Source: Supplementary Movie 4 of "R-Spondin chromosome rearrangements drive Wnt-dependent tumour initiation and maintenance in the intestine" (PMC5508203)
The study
The authors use doxycycline-inducible CRISPR/Cas9 in transgenic mice to make the Ptprk-Rspo3 (P-Rspo3) inversion and the Eif3e-Rspo2 deletion, both found in human colorectal cancer, and test what each does to intestinal epithelium in organoids and in mice. R-spondins are secreted proteins that potentiate Wnt signalling; RSPO1 is normally added to organoid medium.

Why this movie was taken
It is one of four matching movies comparing dox-naive (wild-type) and dox-treated P-Rspo3 mouse small-intestinal organoids in ENR medium (EGF, Noggin, R-spondin) or EN medium (no R-spondin). This one shows dox-treated P-Rspo3 organoids in EN; they had been selected without RSPO1 for 2 weeks beforehand. Organoids are in Matrigel, filmed in a Nikon Biostation by transmitted light, in greyscale with no fluorescent marker. Single panel; one image per hour for 72 h, starting 24 h after plating (72 frames). No clock or scale bar is visible in the frames supplied.

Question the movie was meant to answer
How do P-Rspo3 organoids behave over three days without added R-spondin, in growth, shape and survival?

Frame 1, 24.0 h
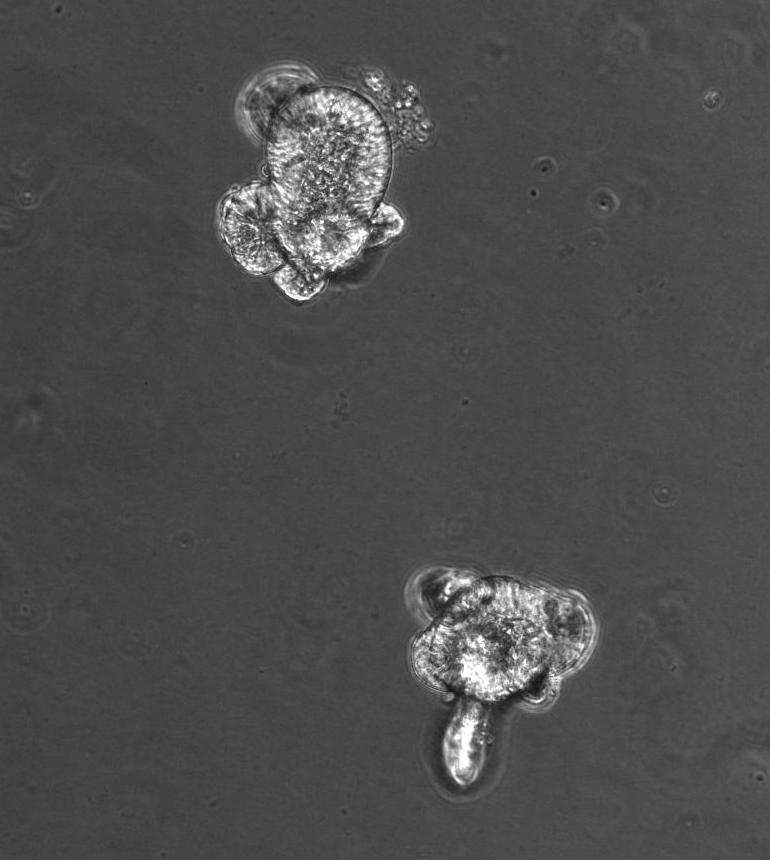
Each of these two organoids is a closed sheet of mouse small-intestinal epithelium, its apical side facing a central lumen and its basal side the Matrigel. In normal organoids, the buds are crypt-like: Lgr5+ stem cells sit among Paneth cells that supply Wnt3, and their progeny move into the central, villus-like body, differentiate and are shed into the lumen. R-spondin sustains this by binding LGR receptors and drawing off RNF43/ZNRF3, the ligases that otherwise remove Frizzled from the stem-cell surface. Without it, wild-type crypts typically lose their stem cells and the organoid dies within days. The Ptprk-Rspo3 inversion should place Rspo3 under the Ptprk promoter, so these epithelial cells could make their own ligand; the EN medium tests whether that is enough.

One day after plating, both epithelia are intact and already budded. The upper organoid has a thick wall of tall, radially aligned columnar cells around a granular lumen that probably holds mucus and shed cells, with several short buds; the lower one bears similar lobes and one elongated, crypt-like bud. The loose rounded cells beside the upper organoid are probably dead cells or plating debris. Two weeks of prior selection makes Wnt self-sufficiency likely, but a single frame cannot show continued growth.

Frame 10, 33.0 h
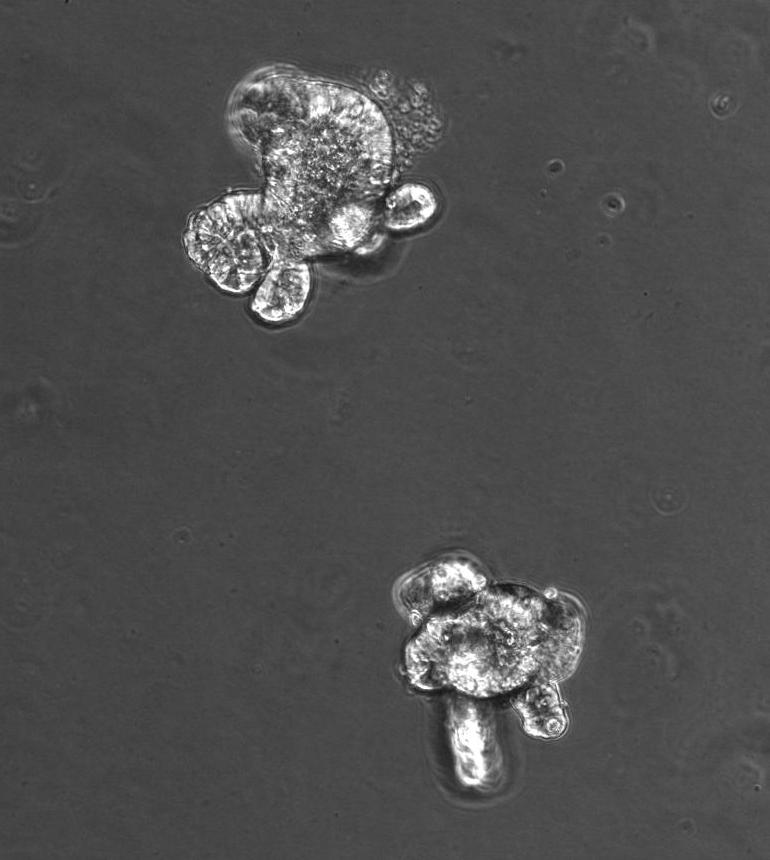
Both epithelia are actively making crypts without supplied R-spondin. In the upper organoid, two buds that were short bulges at 24 h have pushed steadily into the Matrigel and become rounded lobes on narrower necks, while the larger neighbouring lobe has moved outward from the body. In the lower organoid, a barely emerged bud has become a short finger; its long bud has thickened more than lengthened.

The projected area of the upper organoid rises by about a quarter in nine hours and that of the lower by about an eighth. Division could supply all of it: crypt cells divide asynchronously, so at a cycle of roughly 12 h many would already have divided. Turning of the organoids and swelling may add to the outline. The narrow necks need a change of cell shape as well; in other organoid work, actomyosin-driven apical constriction helps fold the crypt outward [PMC11999871].

The walls stay cohesive, with no obvious wave of cell death. That fits Wnt signalling sustained by the cells' own Rspo3, though the movie does not measure it.

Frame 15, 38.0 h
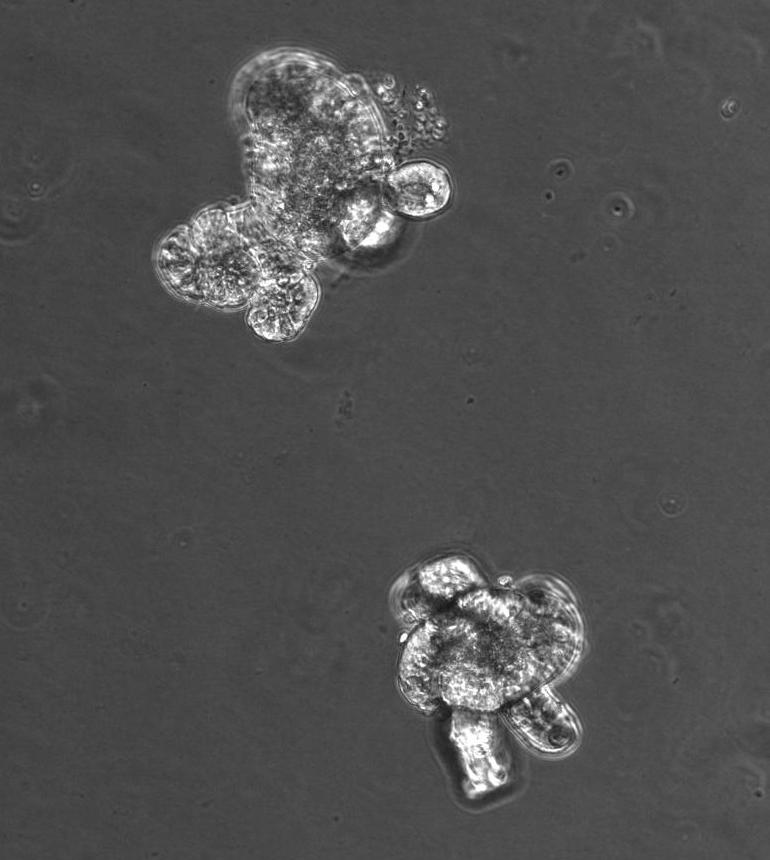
The crypts keep enlarging without supplied R-spondin, and the new growth is steady, not a burst. In the upper organoid, the large lobe lengthens away from the body while keeping wedge-shaped cells around a granular lumen. Its outer edge becomes scalloped, with a small cap partly set off from the rest; this could be an early secondary bud, but the indentations are shallow and shift, so fission is not established. The two smaller buds broaden, and the body extends too. In the lower organoid, the short finger grows into a longer, rounded crypt, while the long bud widens at its tip with little gain in length.

Proliferation probably drives much of this: even five hours at a 12-hour cycle could add about a third more cells if all were cycling, against an area gain of less than a fifth in either organoid. Lumen swelling and changes in tilt may contribute. The epithelium remains cohesive, further supporting self-sustained Wnt signalling.

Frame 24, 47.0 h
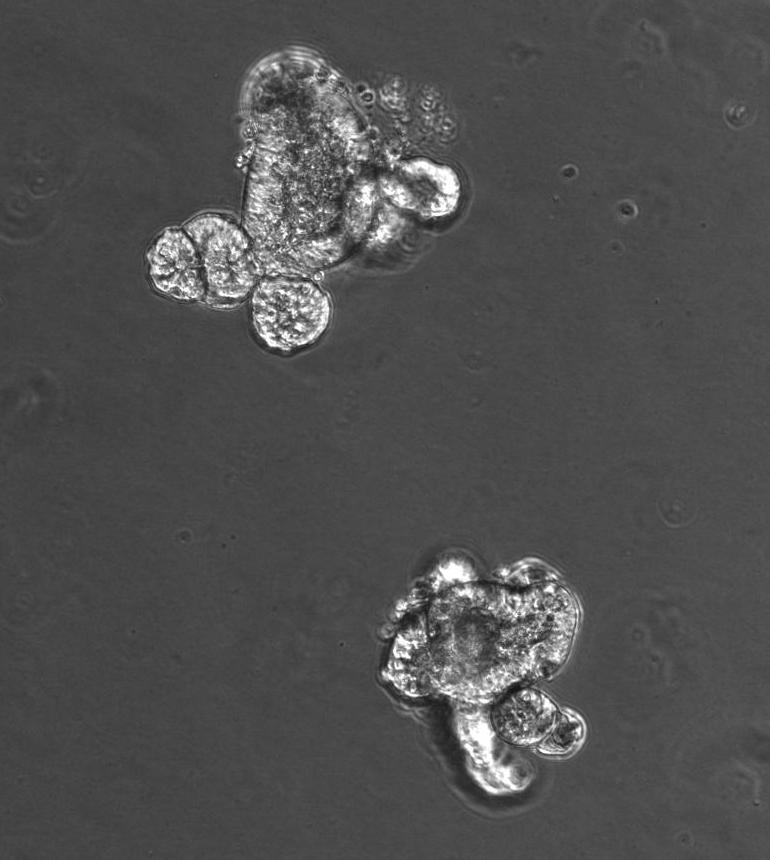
The crypts are now subdividing as well as enlarging. In the upper organoid, the tentative cap on the large lobe has become a separate compartment. A cleft is evident by 40 h and persists, and cells in each half radiate around their own centre, strengthening the case for a secondary crypt. The bud beside it rounds up on a tight neck.

In the lower organoid, the short finger gains a waist between 42 and 44 h, leaving a round proximal lobe and a smaller cap. Division alone would hardly fold it that fast; actomyosin constriction or a change in lumen pressure probably contributes. Because the waist crosses the finger's axis, this does not resemble classic crypt fission, which splits from the base, and overlapping lobes could mimic part of it. The long bud bends at its tip.

A few rounded, possibly dying cells collect along the lower body's flank, but both epithelia remain cohesive. Continued crypt formation at 47 h fits self-supplied R-spondin.

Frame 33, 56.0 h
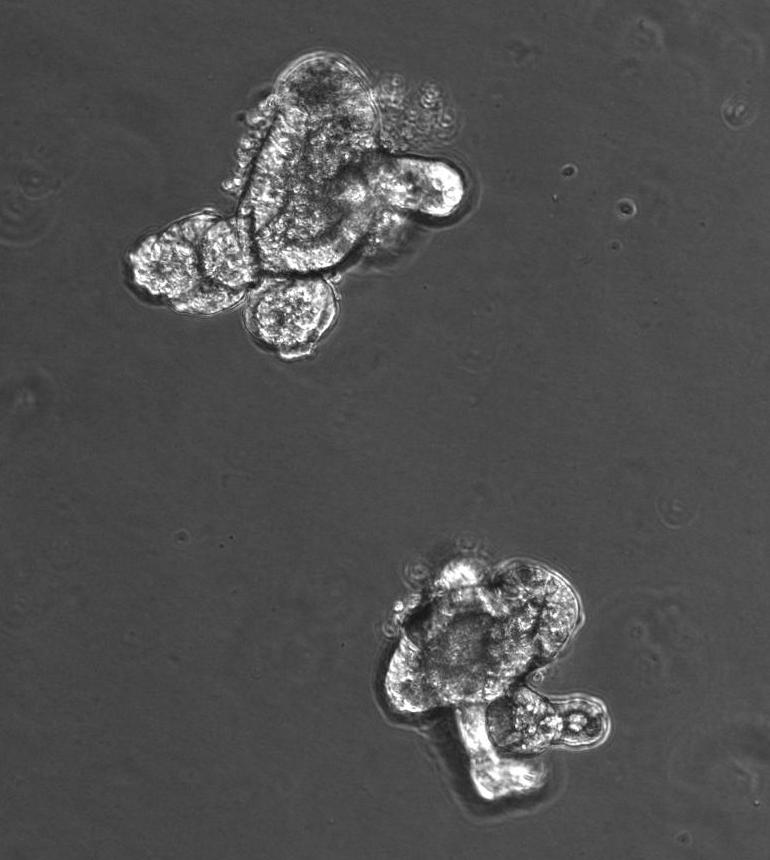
Growth is now concentrated in the crypts, while the upper organoid's central body gains little size and its far end tapers. This fits a tissue whose crypts keep dividing while its body balances cell supply against loss. The lower organoid's distal cap grows steadily into a short finger beyond its waist. The waist persists for nine hours, making a real constriction more likely than overlapping lobes. The neighbouring long crypt bends into a foot at its tip, possibly an early branch.

In the upper organoid, the round bud opposite the paired lobe lengthens. The pair pushes outward, and each half keeps its own rounded group of cells. Tissue lying beneath them bulges out between the two, so the cleft no longer notches the outline on that side, but it still separates the halves. The case for a secondary crypt therefore stands.

Rounded cells accumulate along the upper body's basal flank, and a few appear on the lower bud. They are probably dying, although intestinal cells normally shed apically. Losses remain local, and the walls stay cohesive, so self-supplied R-spondin still appears sufficient.

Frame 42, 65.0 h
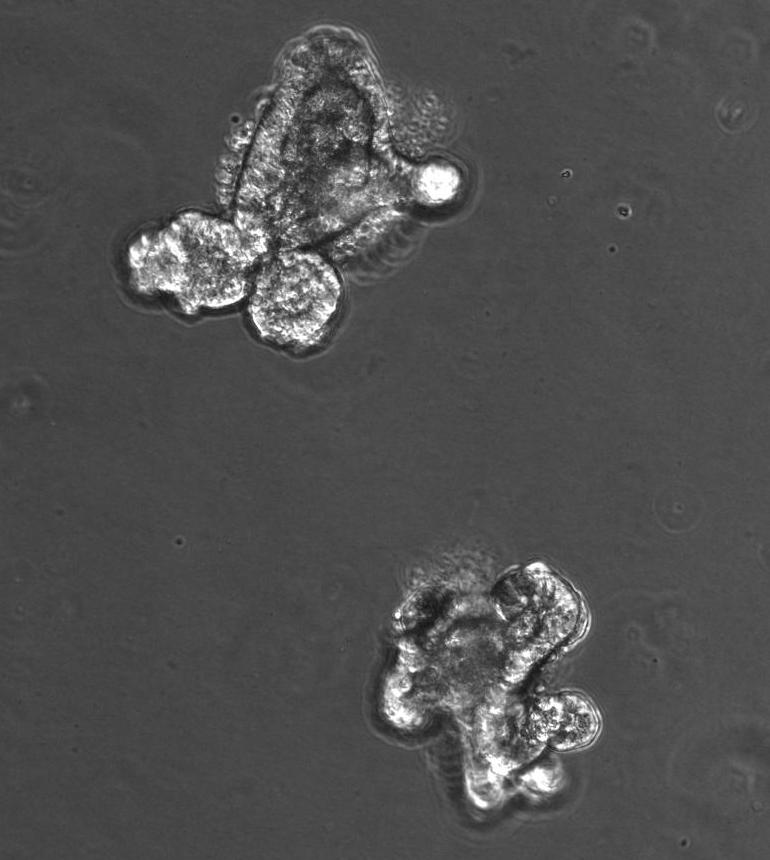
Crypts are still remodelling at 65 h, now more by narrowing and branching than by simple enlargement. In the upper organoid, the finger-like bud rounds into a compact bulb while its shaft narrows and merges into a tapering body. Its tip does not advance, so this is shape change more than growth, probably constriction at the crypt's neck, although tilt may exaggerate it. The opposite end of the body extends steadily, and the round lower bud widens slightly. By about 60 h, the paired lobe is a cluster of at least three rounded compartments, one of them ringing a dark centre by 62 h, so it probably holds several crypts. Its divisions look faint at 65 h, but that frame is softer in focus.

In the lower organoid, the foot of the long crypt notches by about 60 h and ends as two tips, strengthening the earlier suggestion of a branch. The neighbouring cap fills out into a round lobe, though overlap now hides its waist.

Debris spreads beside the lower body, whose outline becomes more indented, suggesting some cell loss, though focus is shifting too. Surviving, branching crypts still fit self-supplied R-spondin.

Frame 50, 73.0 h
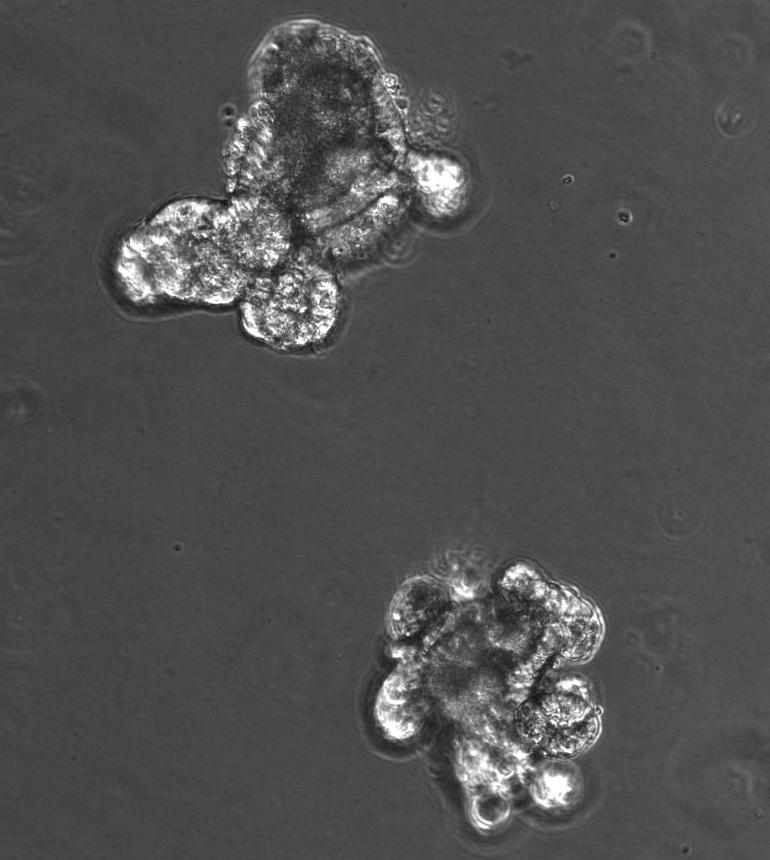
Both organoids are still building lobes without supplied R-spondin, and the upper one's central body is growing again after its earlier pause. Its far end broadens steadily from a taper to a dome, about a third wider than at 65 h, while its lumen goes on darkening, as it had already begun to do, probably as shed cells and mucus collect. Luminal pressure could help widen it and may absorb the shaft of the bulb-shaped bud, whose neck becomes shorter and broader as its head enlarges. At the base of the paired lobe, a rounded compartment of radially arranged cells stands out again by 68 h. It lies where the lobe's inner half lay before, so it is probably that half and not a new crypt.

The lower organoid now shows the clearest branching so far: the two tips of its long crypt part from about 66 h, one swelling into a round bulb and the other enclosing a ring-like cavity. One flank rounds into a lobe with its own dark lumen, and the smooth lobe beside it divides into an end bud and a side bulb. The indented outline I linked to cell loss at 65 h now looks at least partly like budding. Peripheral debris persists without spreading inward, consistent with sustained self-supplied Wnt support.

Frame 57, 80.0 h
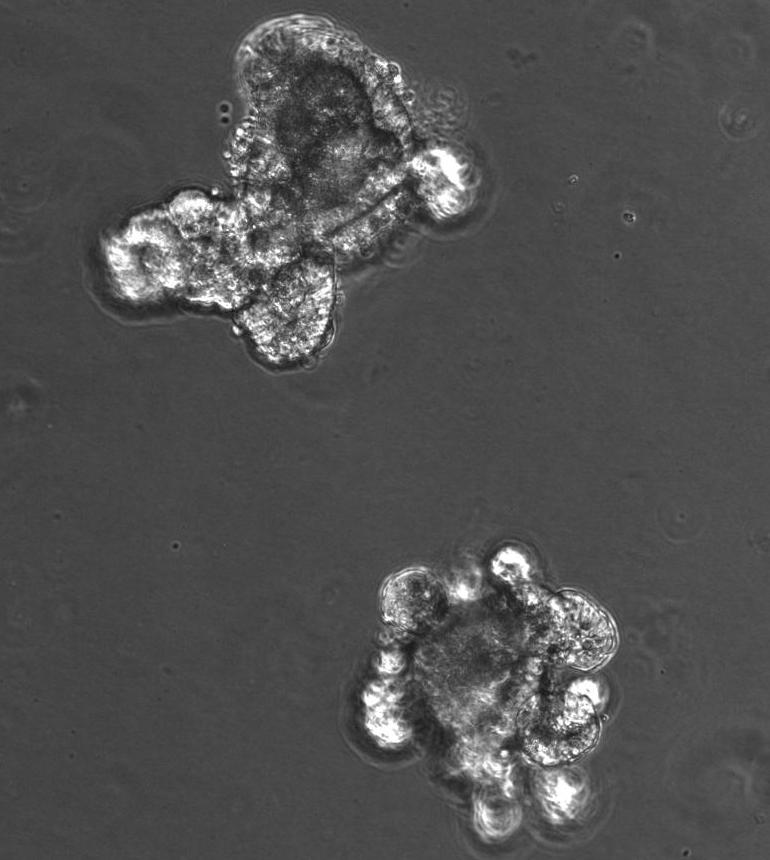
The lower organoid is settling into the mature layout of a central body ringed by crypts, still without supplied R-spondin. Its buds move outward on almost every side while the body rounds up around one broad dark lumen. Because they spread in all directions, growth or lumen expansion explains this better than drift. The two-part lobe that divided by 73 h divides its labour: its tip pinches into a small bulb from about 75 h, while its flank swells into a broad lobe whose tall cells fan around a centre, as in a crypt base. Proliferation probably supplies the cells, and constriction the necks.

In the upper organoid, the round lower bud lengthens into a blunt lobe and the paired lobe's end advances slightly. The compartment at that lobe's base loses its clear outline but still shows a small dark centre at 80 h, so it has probably been blurred by overlap and focus, not lost. The body's far end keeps widening. More rounded, probably dying cells sit along the body's flank, but the epithelium holds together, as expected if its own Rspo3 still sustains the crypts.

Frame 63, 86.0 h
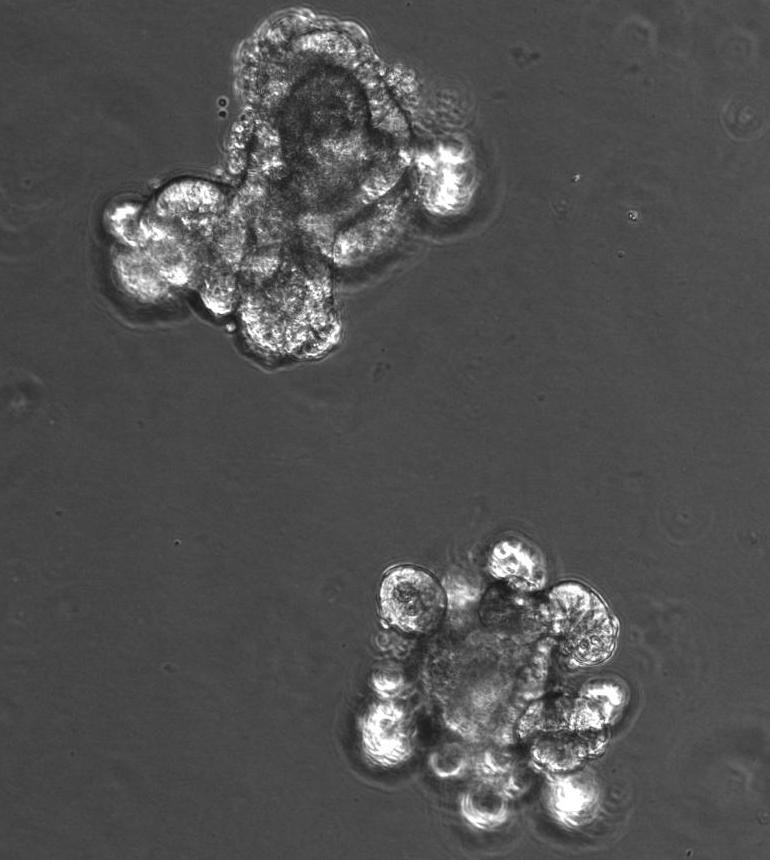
The crypts are now producing buds of their own, while the upper body's far end goes on widening slowly. In the upper organoid, the paired lobe's end develops a corner bump from about 83 h that rounds into a small bud by 86 h, while the middle of the lobe swells into a smooth dome. Cells there ring a dark centre at 82 h, when a shift of focus exposes them for a single frame. They lie farther out than the compartment at the lobe's base, so the lobe probably contains several separate crypts. The lower bud broadens and its edge becomes scalloped, possibly the start of further subdivision.

In the lower organoid, the bulb pinched from the lobe's tip enlarges steadily, and one lobe of the neighbouring pair pushes outward, with a dark line between them that could be a cleft or their overlap. Another bud now shows an epithelial ring around a small lumen, though sharper focus helps reveal it. Proliferation probably supplies these cells while local constriction shapes the necks. Peripheral rounded cells persist without widespread breakdown, consistent with continued Rspo3-supported Wnt signalling.

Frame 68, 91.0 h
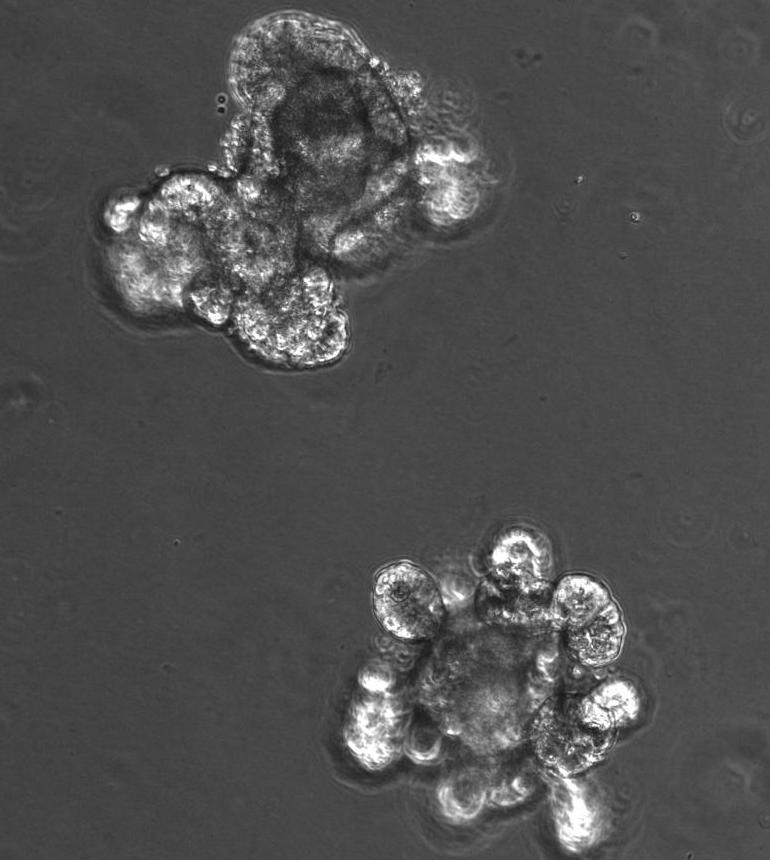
The crypts are still extending and subdividing without supplied R-spondin, most clearly in the lower organoid. One round bud lengthens steadily outward into a finger, another stretches from a sphere to an oval, and a third enlarges as its epithelium arches around a lumen. Proliferation probably feeds this growth, although small buds along one flank, including a ring-shaped one newly clear of the body, shift sideways together, so some turning is likely. The curved crypt shows a crease between two groups of radially arranged cells at 91 h. That could be the start of fission, but the crease is faint and inconsistent earlier. In the neighbouring pair, the distal bulb separates further, while the dark line between its lobes fades, so it may have been overlap.

In the upper organoid, the bulb-shaped bud across the body spreads into two lobes by 89 h, although it lies out of focus and tilt may exaggerate the split. The lower bud broadens and notches on one side, strengthening the case for subdivision, and a small bud beside it rounds up. The body's far end smooths into a dome with a thick wall. Rounded cells remain peripheral, and neither epithelium collapses, consistent with continuing Rspo3 support.

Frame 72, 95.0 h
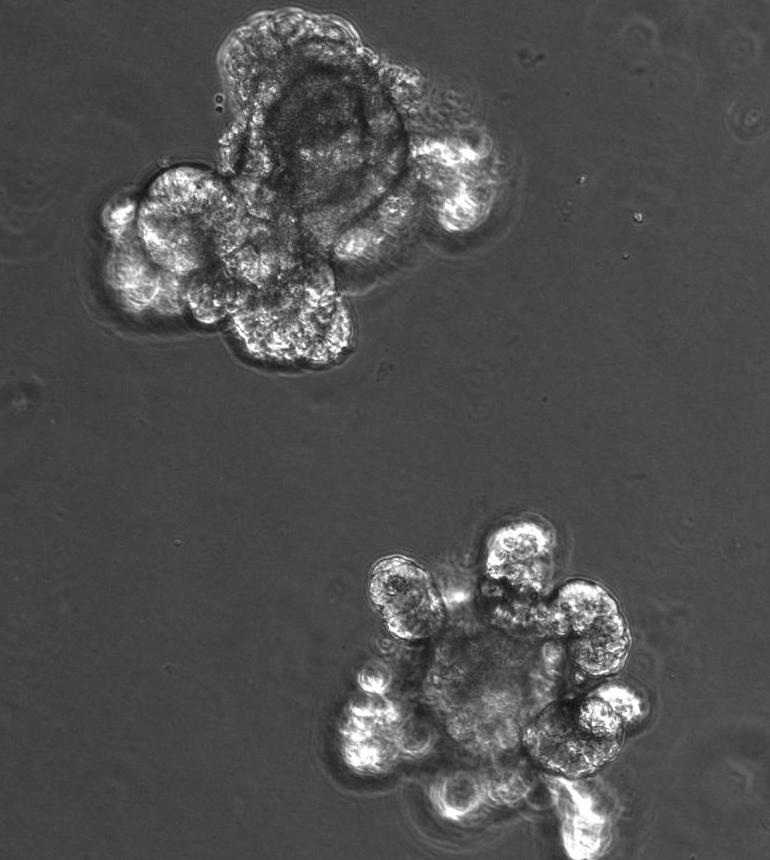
The epithelium is still reshaping its crypts at the end of the movie, after three days without supplied R-spondin. In the upper organoid, the middle of the paired lobe rounds into a distinct dome whose tall cells fan around a centre, clearest from 93 h. This strengthens the case for a crypt there, probably enlarged by division, though sharper focus helps reveal it. The out-of-focus, two-lobed bud across the body extends farther.

In the lower organoid, the oval bud lengthens and gains a slight indentation on one side by 95 h, perhaps through local constriction, and the bud with the arched epithelium pushes outward. The curved crypt keeps traces of its crease until 94 h, with a small notch in its outline, and only the last frame blurs it, so fission there remains possible but unproven. The upper organoid's lower bud loses its notch after about 93 h, so my suggestion of subdivision there is weaker.

Neither epithelium has collapsed. Sustained growth and budding fit Wnt signalling supported by the cells' own Rspo3. In the matching wild-type EN movie, the single organoid breaks up into rounded cells from about 39 h, which supports this reading, but linking survival to Rspo3 itself would still need Rspo3 to be measured or blocked.

